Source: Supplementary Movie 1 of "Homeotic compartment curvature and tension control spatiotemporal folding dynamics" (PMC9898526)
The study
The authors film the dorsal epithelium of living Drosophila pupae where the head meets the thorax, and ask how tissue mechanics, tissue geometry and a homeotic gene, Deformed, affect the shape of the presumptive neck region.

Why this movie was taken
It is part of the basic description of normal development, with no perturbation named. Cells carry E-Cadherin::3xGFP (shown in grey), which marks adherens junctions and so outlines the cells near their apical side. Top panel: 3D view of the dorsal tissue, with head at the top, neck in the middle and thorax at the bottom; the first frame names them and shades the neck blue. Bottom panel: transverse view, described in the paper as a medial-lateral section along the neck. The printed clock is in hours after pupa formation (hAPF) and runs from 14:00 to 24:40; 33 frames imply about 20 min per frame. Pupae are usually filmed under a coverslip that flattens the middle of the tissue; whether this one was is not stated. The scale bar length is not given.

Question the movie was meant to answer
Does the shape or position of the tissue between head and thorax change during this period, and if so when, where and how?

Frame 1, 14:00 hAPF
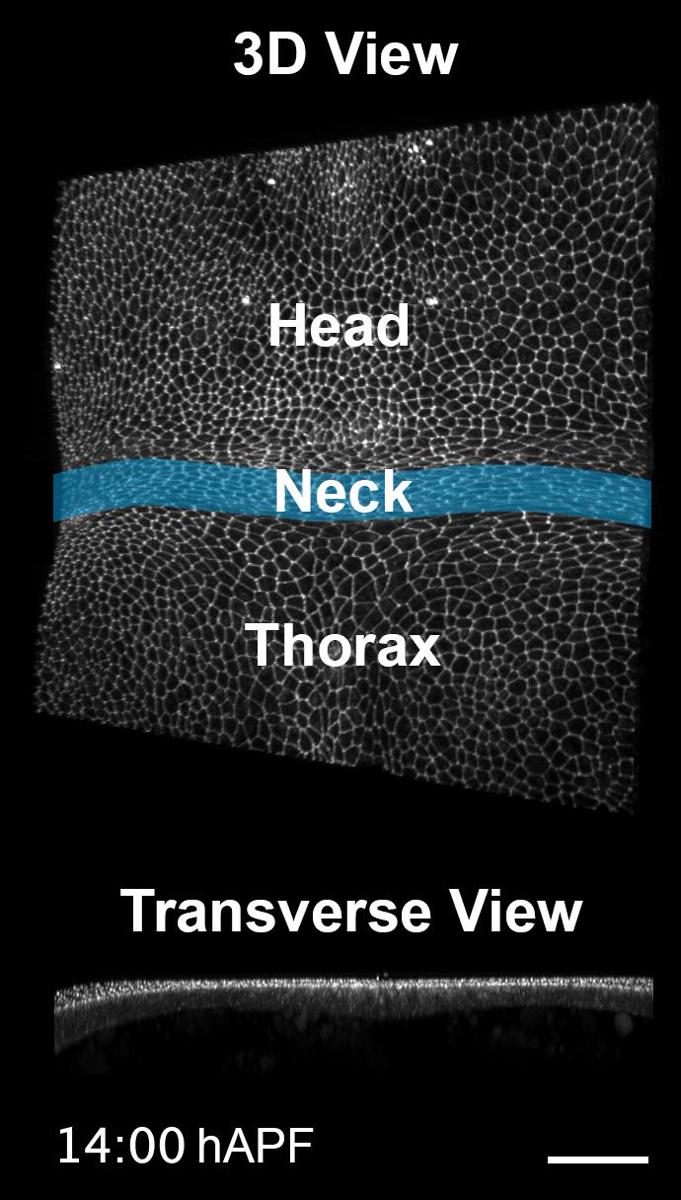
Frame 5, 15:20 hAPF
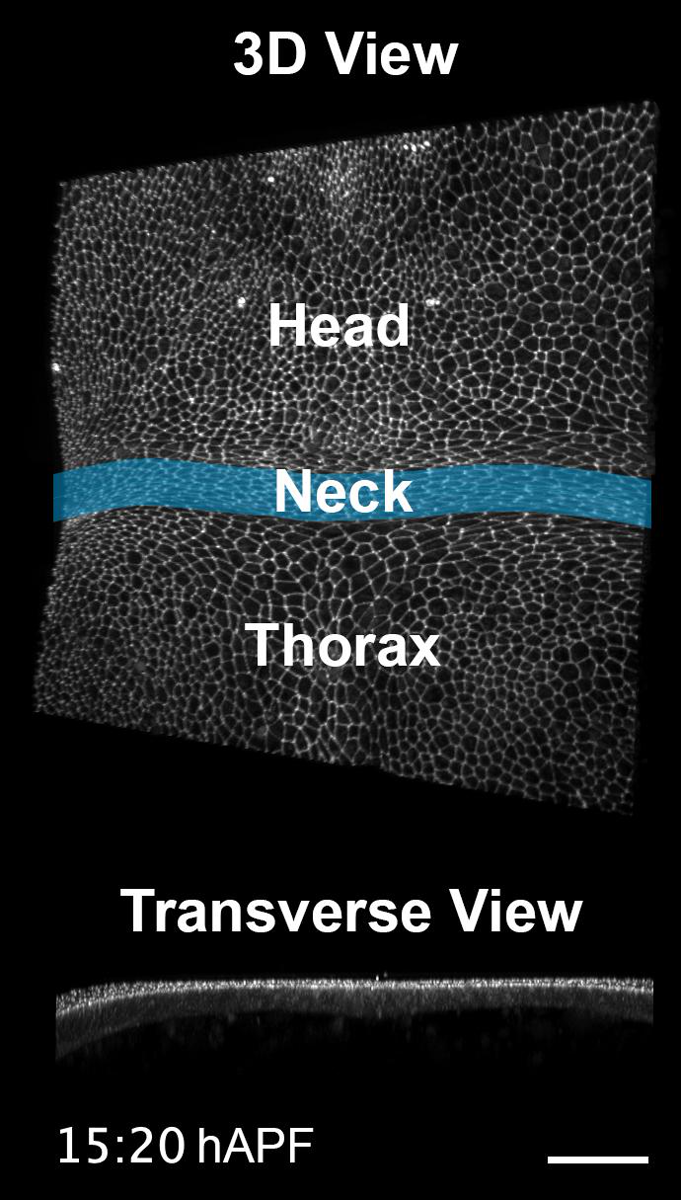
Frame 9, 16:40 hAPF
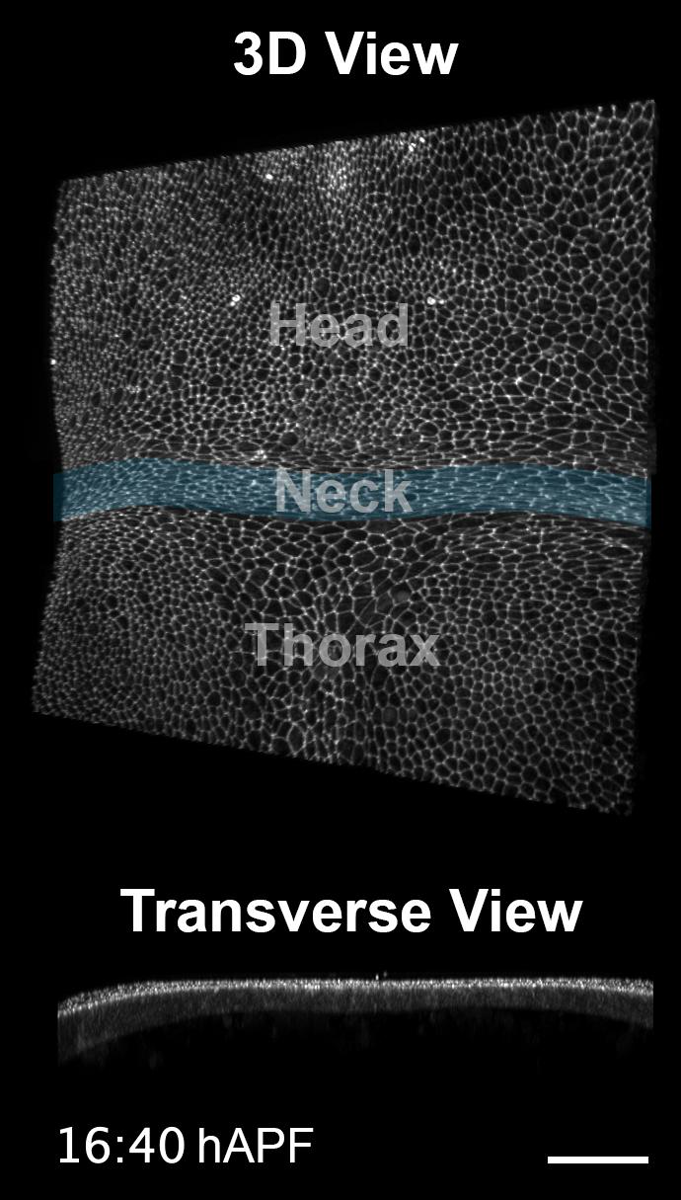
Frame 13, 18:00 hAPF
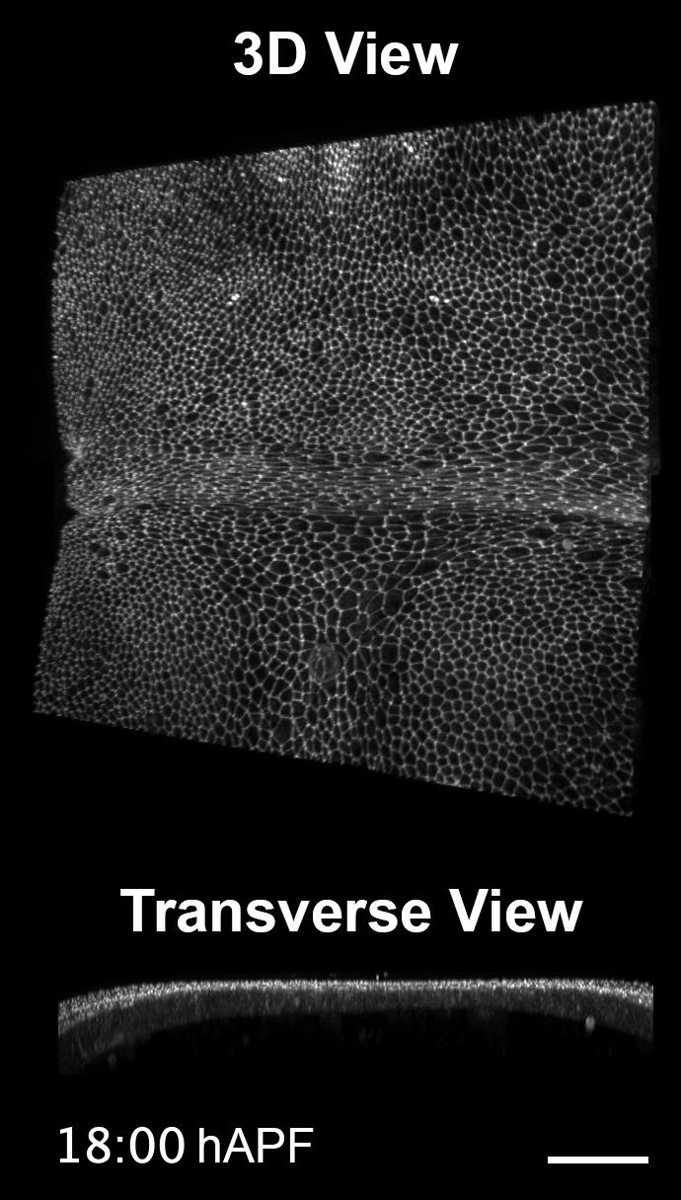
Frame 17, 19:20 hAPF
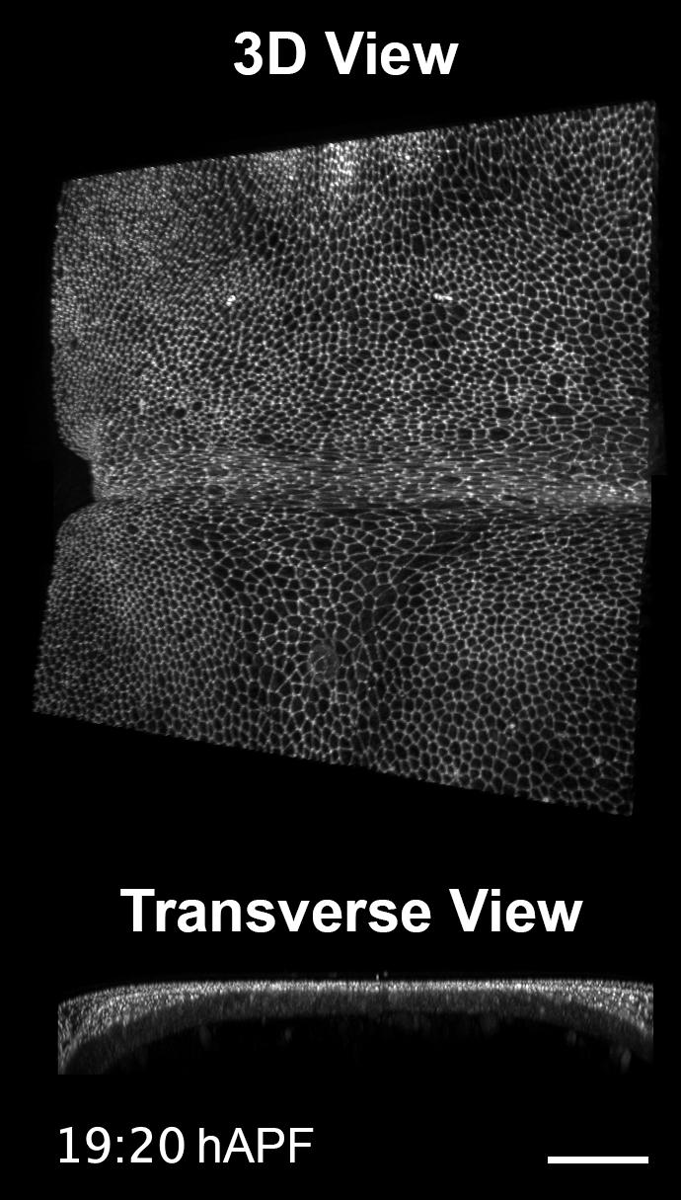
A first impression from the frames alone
Basal reshaping of the neck midline precedes apical sinking. Seen: an inward basal bulge under the midline at 14:00 hAPF becomes shallower by 16:40 and is gone by 18:00, while the apical line stays level. At about 20:40 the basal edge begins to descend with little apical movement. Inference: the basal side is remodelled first, by basal contraction, changes in cell height or matrix release, so a purely apical tension model may miss an early step. The single section and weak basal signal leave room for tissue crossing the section plane.

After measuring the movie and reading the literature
Small basal bulge flattens before neck folding
In one fly pupa imaged before its neck fold forms, the underside of the tissue at the midline sags inward by about 3 µm relative to its sides and levels out within about four hours, mostly because the underside on either side moves inward; the paper already plots the later part of this.

What decides cause is missing: no whole-membrane marker from 14 h, no basal-only cut and no second intact flattened pupa. The pattern rests on one pupa.

In that pupa the bulge is real in the image. Single frames mislead because blurred cells drift below the sheet, but medians over successive frames keep the sag. Relative to the shoulders it is 3.2 µm at 14:00, 0.7 µm at 16:40 and zero near 17:30, which matches the reader's timing. The described motion needs correcting. Shoulder basal edges move inward by 2.5 to 3.8 µm, in 16 of 16 small blocks. The midline itself rises at most 1 to 2 µm: 6 of 8 blocks move outward, only 3 by more than 1 µm, and the tissue just left of it moves inward. Apical edges move about 1 µm. So the shoulders appear to thicken while the midline thins slightly. Later, from 20:20 to 21:20, the midline basal edge drops 3.8 µm and the apical edge 0.4 to 0.9 µm, though bright flanks above may mask apical movement, and the ten-animal height curve shows no such thickening.

No clean repeat exists in the three other movies opened. Flattened controls in Movies 4 and 5 seem to be the same pupa. The one non-flattened pupa measured has no sag, hinting that flattening creates or reveals it. A flattened pupa with lateral cuts thins centrally, but cutting confounds it.

The paper holds much of this. Its basal tracking shows a midline dip at 16 h that is flat by 18 h, and its ten-animal plot has basal speed near -0.5 µm/h at zero curvature at 16 h. Basal recoil is present at 14 h while apical recoil is almost nil, as a reviewer noted. The charge that a purely apical model misses a step is misplaced: the authors also test tension times curvature basally and say apical-basal velocity differences are not predicted.

My preferred reading, at even odds, is a slightly thick medial epithelium whose basal outline is straightened as the basal sides move inward. A broad medial basal actomyosin patch at 14 h, narrower at 18 h, favours epithelium. Against tension as the timer, basal recoil stays flat until about 17 h. The strongest rival is the display: the section is described as a 10 to 20 µm maximal projection, so tissue shifting through the slab could mimic thickness change. Basal-first remodelling remains possible and untested.

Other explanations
(1) Projection-slab effect, about 30%: Methods describe the transverse view as a maximal projection of a 10-20 µm slab along the neck-thorax boundary, so the lowest signal, and the apparent shoulder thickening, may come from tissue just anterior or posterior. For: the medial basal patch narrows 14 to 18 h. Against: the authors track the boundary to place the slab. Not excluded. (2) Active basal contraction or matrix change first, as the reader proposed, about 12%: for, basal recoil exists at 14 h, shoulder basal edges lead apical ones, and collagen IV under the notum rises from 14 to 20 h in 13 of 13 pupae. Against, basal recoil does not rise until about 17 h; collagen data are notum, not neck; no basal-only cut. (3) Moving cells, scatter or bleaching, about 8%: they corrupt single frames, but temporal medians keep the sag. Midline plateau intensity falls 54 to 37, yet the edge is set at half the local plateau. (4) For the late step only: bright flanks above the front may hold the apical edge up. The ten-animal mean height shows no comparable thickening and falls from about 19 h, which counts against a general basal lead, though it averages over the full width.

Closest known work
Nearest, opened: PMC9898526 (source), same tissue; plots the 16-18 h end of the flattening and ten-animal basal speeds. Left as new: only the 14-16 h part, the one-pupa shoulder thickening and a possible late midline basal lead. Also opened: PMC10958205, collagen IV under the pupal notum increases from 14 to 20 h; relevant timing, no folding or thickness. Abstract only: PMC6218478 (wing-disc folds from lower basal and higher lateral tension; different tissue and sign), PMC6276876 (basal myosin loss needed for the ventral furrow), PMC11961693 (weakened cell-matrix adhesion starts basal folding). Three searches found no other paper on pupal neck folding.

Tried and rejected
Fixed-threshold and steepest-slope basal edges and single-frame tracing jumped onto moving cells. First Movie 4/5 traces failed because the crop cut off the apical layer. One script failed. Shoulder traces in a check after about 17-18 h and all traces in a check after about 22:40 are unreliable and unused. Movies 4 and 5 top as replicates: rejected, apparently the same pupa. My first reading, that the sides simply sink as a whole, was narrowed because shoulder apical edges move only about 1 µm before 18 h. Opening PMC6218478 failed at the call limit.

